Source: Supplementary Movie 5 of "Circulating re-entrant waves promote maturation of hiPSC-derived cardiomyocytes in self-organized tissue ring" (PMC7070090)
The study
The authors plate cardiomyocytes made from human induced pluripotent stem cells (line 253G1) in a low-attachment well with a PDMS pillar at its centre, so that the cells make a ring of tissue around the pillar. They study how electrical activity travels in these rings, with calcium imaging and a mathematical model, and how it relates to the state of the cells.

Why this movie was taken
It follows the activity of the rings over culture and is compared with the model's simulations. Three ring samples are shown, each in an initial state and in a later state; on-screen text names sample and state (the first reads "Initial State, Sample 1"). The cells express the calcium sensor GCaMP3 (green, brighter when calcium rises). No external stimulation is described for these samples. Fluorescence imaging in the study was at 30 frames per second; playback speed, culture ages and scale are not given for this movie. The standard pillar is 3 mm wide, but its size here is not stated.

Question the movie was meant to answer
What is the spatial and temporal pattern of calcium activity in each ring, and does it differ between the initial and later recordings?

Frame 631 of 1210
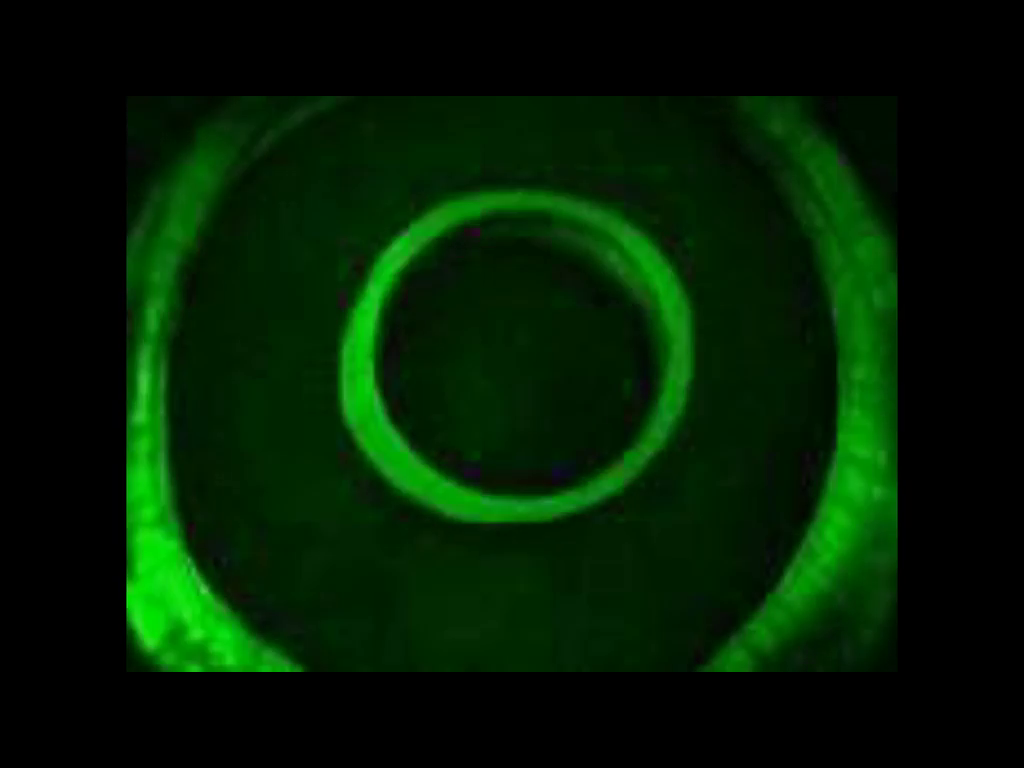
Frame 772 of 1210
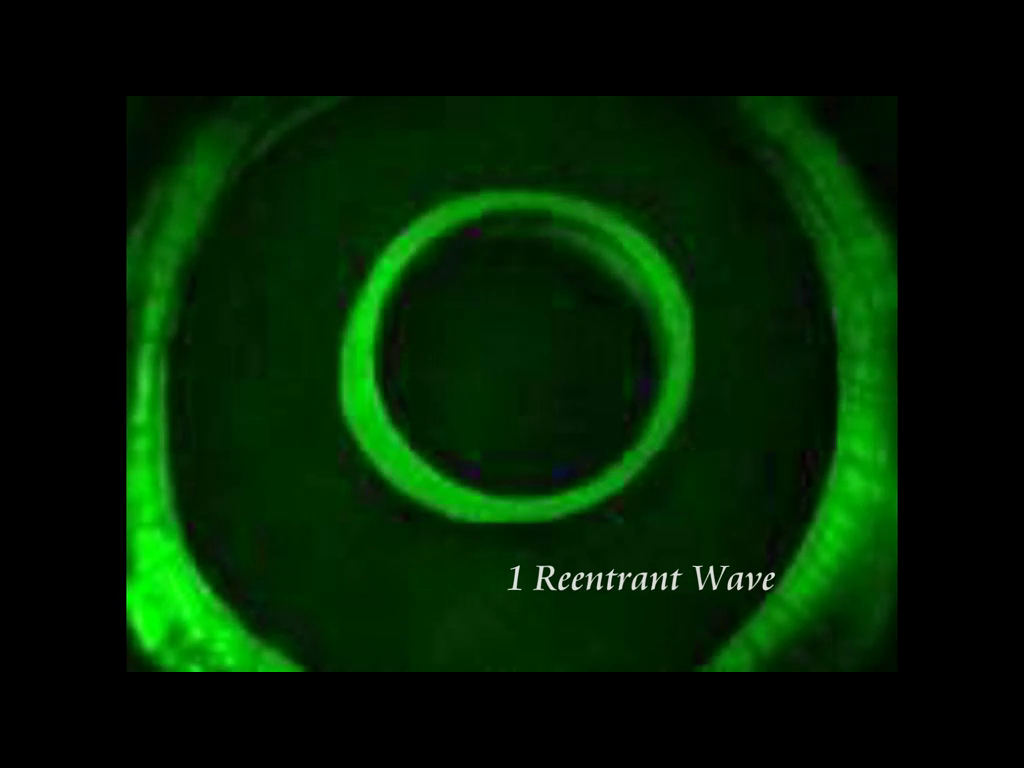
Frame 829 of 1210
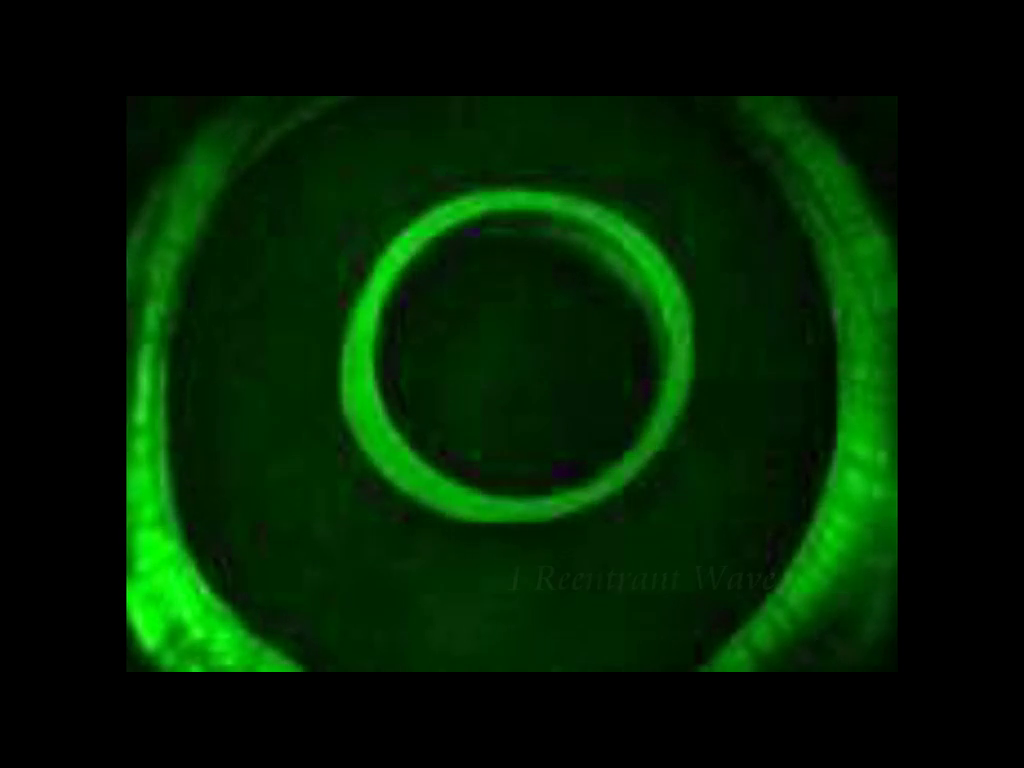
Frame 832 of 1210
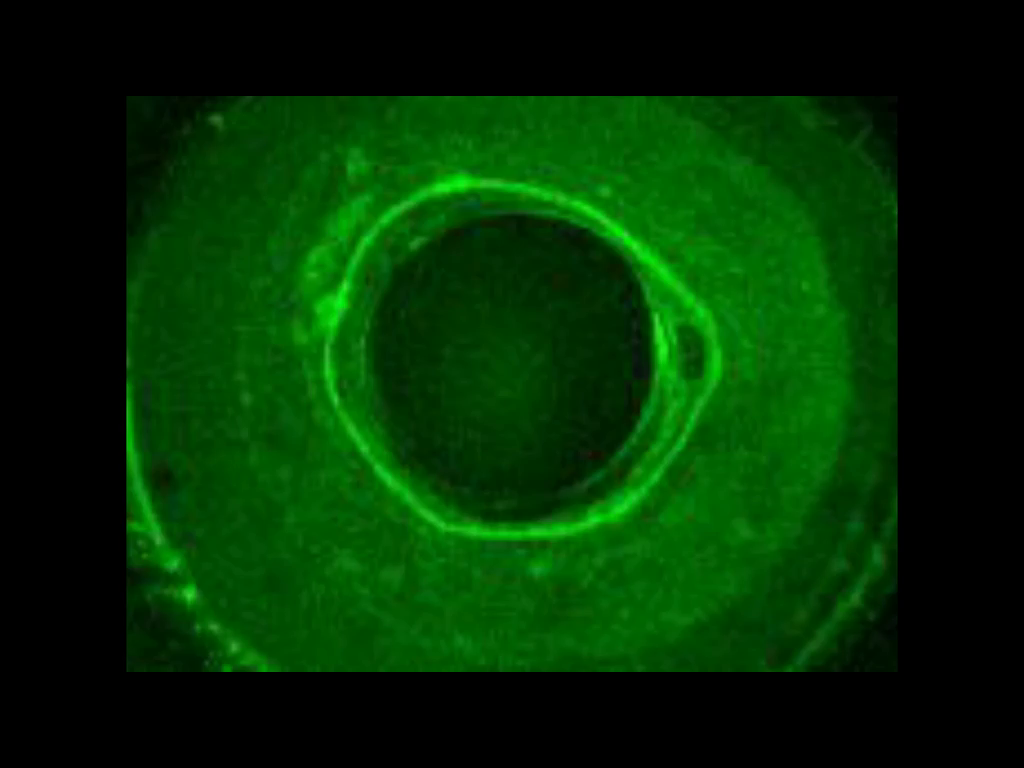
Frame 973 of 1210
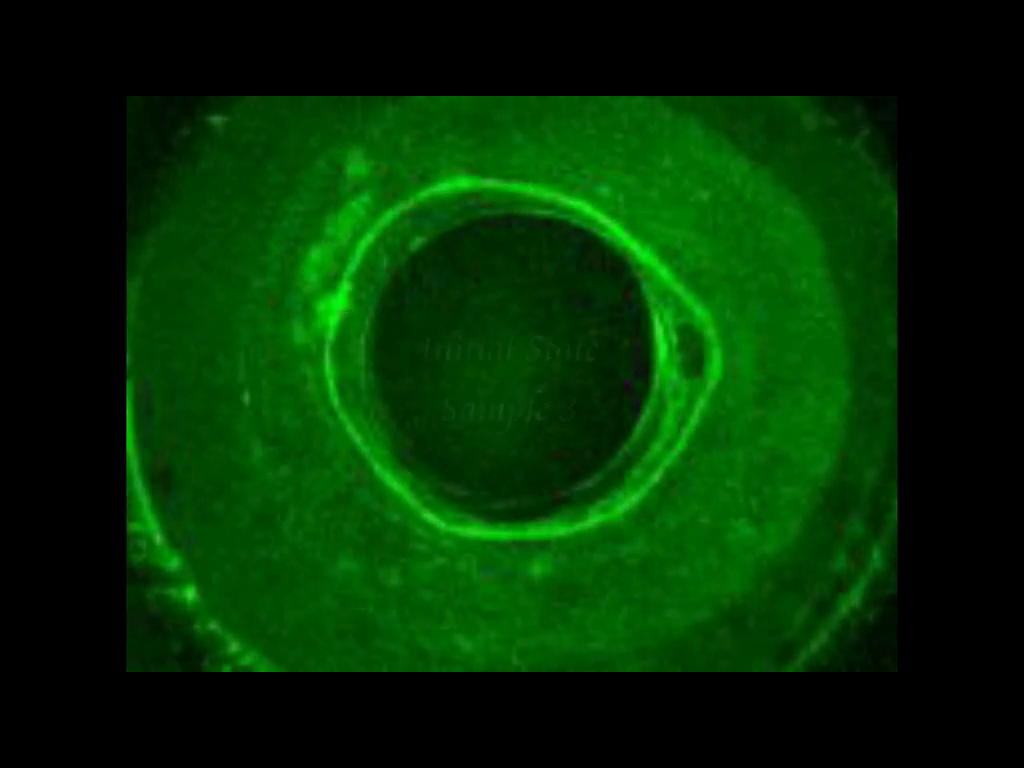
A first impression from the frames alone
Two rings re-excited at nearly the same interval conduct at about twofold different speeds. My notes measured one wave with a 10.8-frame lap in Sample 2, and two waves re-exciting each place every 10.1 frames in Sample 3. The rings look similar in size, so each Sample 3 front travels at about half the speed (about 1.6 against 3 cm/s if both pillars are 3 mm wide and playback is real time). Note 19 blamed the second wave for leaving less recovered tissue, but local recovery time is set by the interval between passes, which differs by only about 6%. One shared curve of speed against recovery time would have to be very steep there. Otherwise the tissues differ in excitability or coupling, and wave number follows from how many wavelengths fit. This corrects my earlier explanation.

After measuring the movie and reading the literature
Matched beat rates, twofold different wave speeds
In one pair of lab-grown heart-tissue rings re-excited at nearly the same interval, the single wave in one ring travels almost twice as fast as the two waves in the other, which suggests, but does not prove, that the tissues differ in how well they conduct.

A ring of heart muscle can carry one wave or several. How often a patch is excited, front speed, perimeter and wave number are tied by one identity: speed = perimeter / (wave number x interval).

What could not be tested comes first. No ring was paced at set intervals, no two-wave ring was turned into one, and true frame timing of the two clips is unknown. One published proxy goes against the idea: after waves are stopped, two-wave tissue conducts fastest (Fig 1g).

What is seen, in 1 pair of rings: one wave laps Sample 2 every 10.84 frames; two waves re-excite Sample 3 every 10.12 frames, with phase winding of one and two turns, stable in both clips. The rings are nearly equal in size and the well-to-pillar ratio suits 3 mm pillars in both. Fronts in Sample 2 are 1.76 times faster in pixels, 1.90 times after scaling, about 2.95 against 1.56 cm/s. The slowing in Sample 3 covers the whole ring, and aliasing is contradicted.

Given equal interval and length, the ratio restates that one ring has two waves. The content is in the cause. A shared speed-recovery curve would need an exponent near 9; published groups imply about 1.2 and the simulation about 0.6. Published one-wave rings are faster at shorter intervals, opposite to one rising curve. So these two tissues probably conducted differently (about 60%). The exponent is fragile: if Sample 3 really ran 10% faster it falls to 3, and at 20% to 1.4. In the other movie with both states, Movie 2, the two-wave ring is 1.4 times slower at an interval 1.4 times shorter, which fits the paper's account. So the near-matched interval was found in 1 of 2 movies that show both states.

That wave number follows from how many wavelengths fit is not shown; in the companion model fit limits only the maximum. Sodium current and connexin 43 are untested.

The paper plots the parts: overlapping rates (Fig 1f), speeds falling with wave number (Fig 2e), and in Supplementary Figure 5c 2.3 against 2.6 Hz with 2.2 against 1.5 cm/s. It blames the shortened interval and makes no matched comparison that I found. The nearest paper, PMC7031392, holds the identity and coupling-dependent curves. What is left is one explicit pair and the steepness argument: a modest instance of variation already visible in the published scatter.

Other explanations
1. Playback or frame timing differs between clips (about 20%). For: unstated; the paper's two-wave mean is 3.30 Hz, 10% above the 2.96 Hz read here, and a 10-23% timing error brings the needed exponent to 3.1-1.2. Against: 2.96 and 2.77 Hz both lie within the day-6 dots, and both speeds lie in the published ranges.
2. Scale differs (about 3%). A factor of about 1.75 would be needed at exponent 1.2; well-to-pillar ratios say both are 3 mm.
3. One shared, very steep curve (about 12%). For: resting tissue at 6-11 cm/s falls to 2 cm/s or less in waves, so rate dependence is strong; the paper's funny-current model couples waiting time to speed (Supp. Fig. 8a). Against: exponent 9; using refractory periods of about 168 and 153 ms, recovery times differ by only about 5%.
4. Local slow segment in Sample 3, alias or wrong wave count (under 5%): contradicted by checks.

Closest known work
PMC7031392 (opened), nearest: same group and rings. Its Eq. 4, pi d = speed x (APD + DI) x n, contains the observation; simulated speed-restitution curves rise with gap-junction strength, beat rate rises and maximum wave number falls (5, 4, 3). Same: coupling as a route to faster one-wave rings. Differs: simulation; says heterogeneity of these cells is low; no matched-interval pair of real rings.
PMC7070090 (source, opened): group rates and speeds.
PMC8226329 (opened): two waves in one human atrial circuit, citing intervals 50-70% of the single wave in experiments; same circuit rather than different rings.
PMC10850789 (opened): notes sample-to-sample variation in conduction velocity.
PMC11165273: not opened.
Left as new: only the explicit near-matched-interval pair and the argument that a shared curve would have to be implausibly steep.

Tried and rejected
Rejected as causes: alias, wave miscount, local slow zone, pixel scale. Not rejected: playback; the every-third-frame decode hides repeated source frames, and Movie 1 shows such repeats in its slowed part and Movie 3 at 1x.
Movie 6 as a recovery curve: failed. One-wave winding is already present while stimulation is labelled ON, phase jumps 0.3-0.5 cycle within the first 30 degrees, mode strength is only 0.80-0.90, the ring is non-circular, scale unknown. Only its relative lap shortening is used.
Within-clip interval drift is under 1%, too small to give a curve.
Measurements against the reading: Fig 1g reversal; playback fragility; Movie 2, where the speed gap goes with a clearly shorter interval as the paper says (speed ratio 1.41 for interval ratio 1.41, exponent about 1); Supp. Fig. 6 stable one-wave rate.

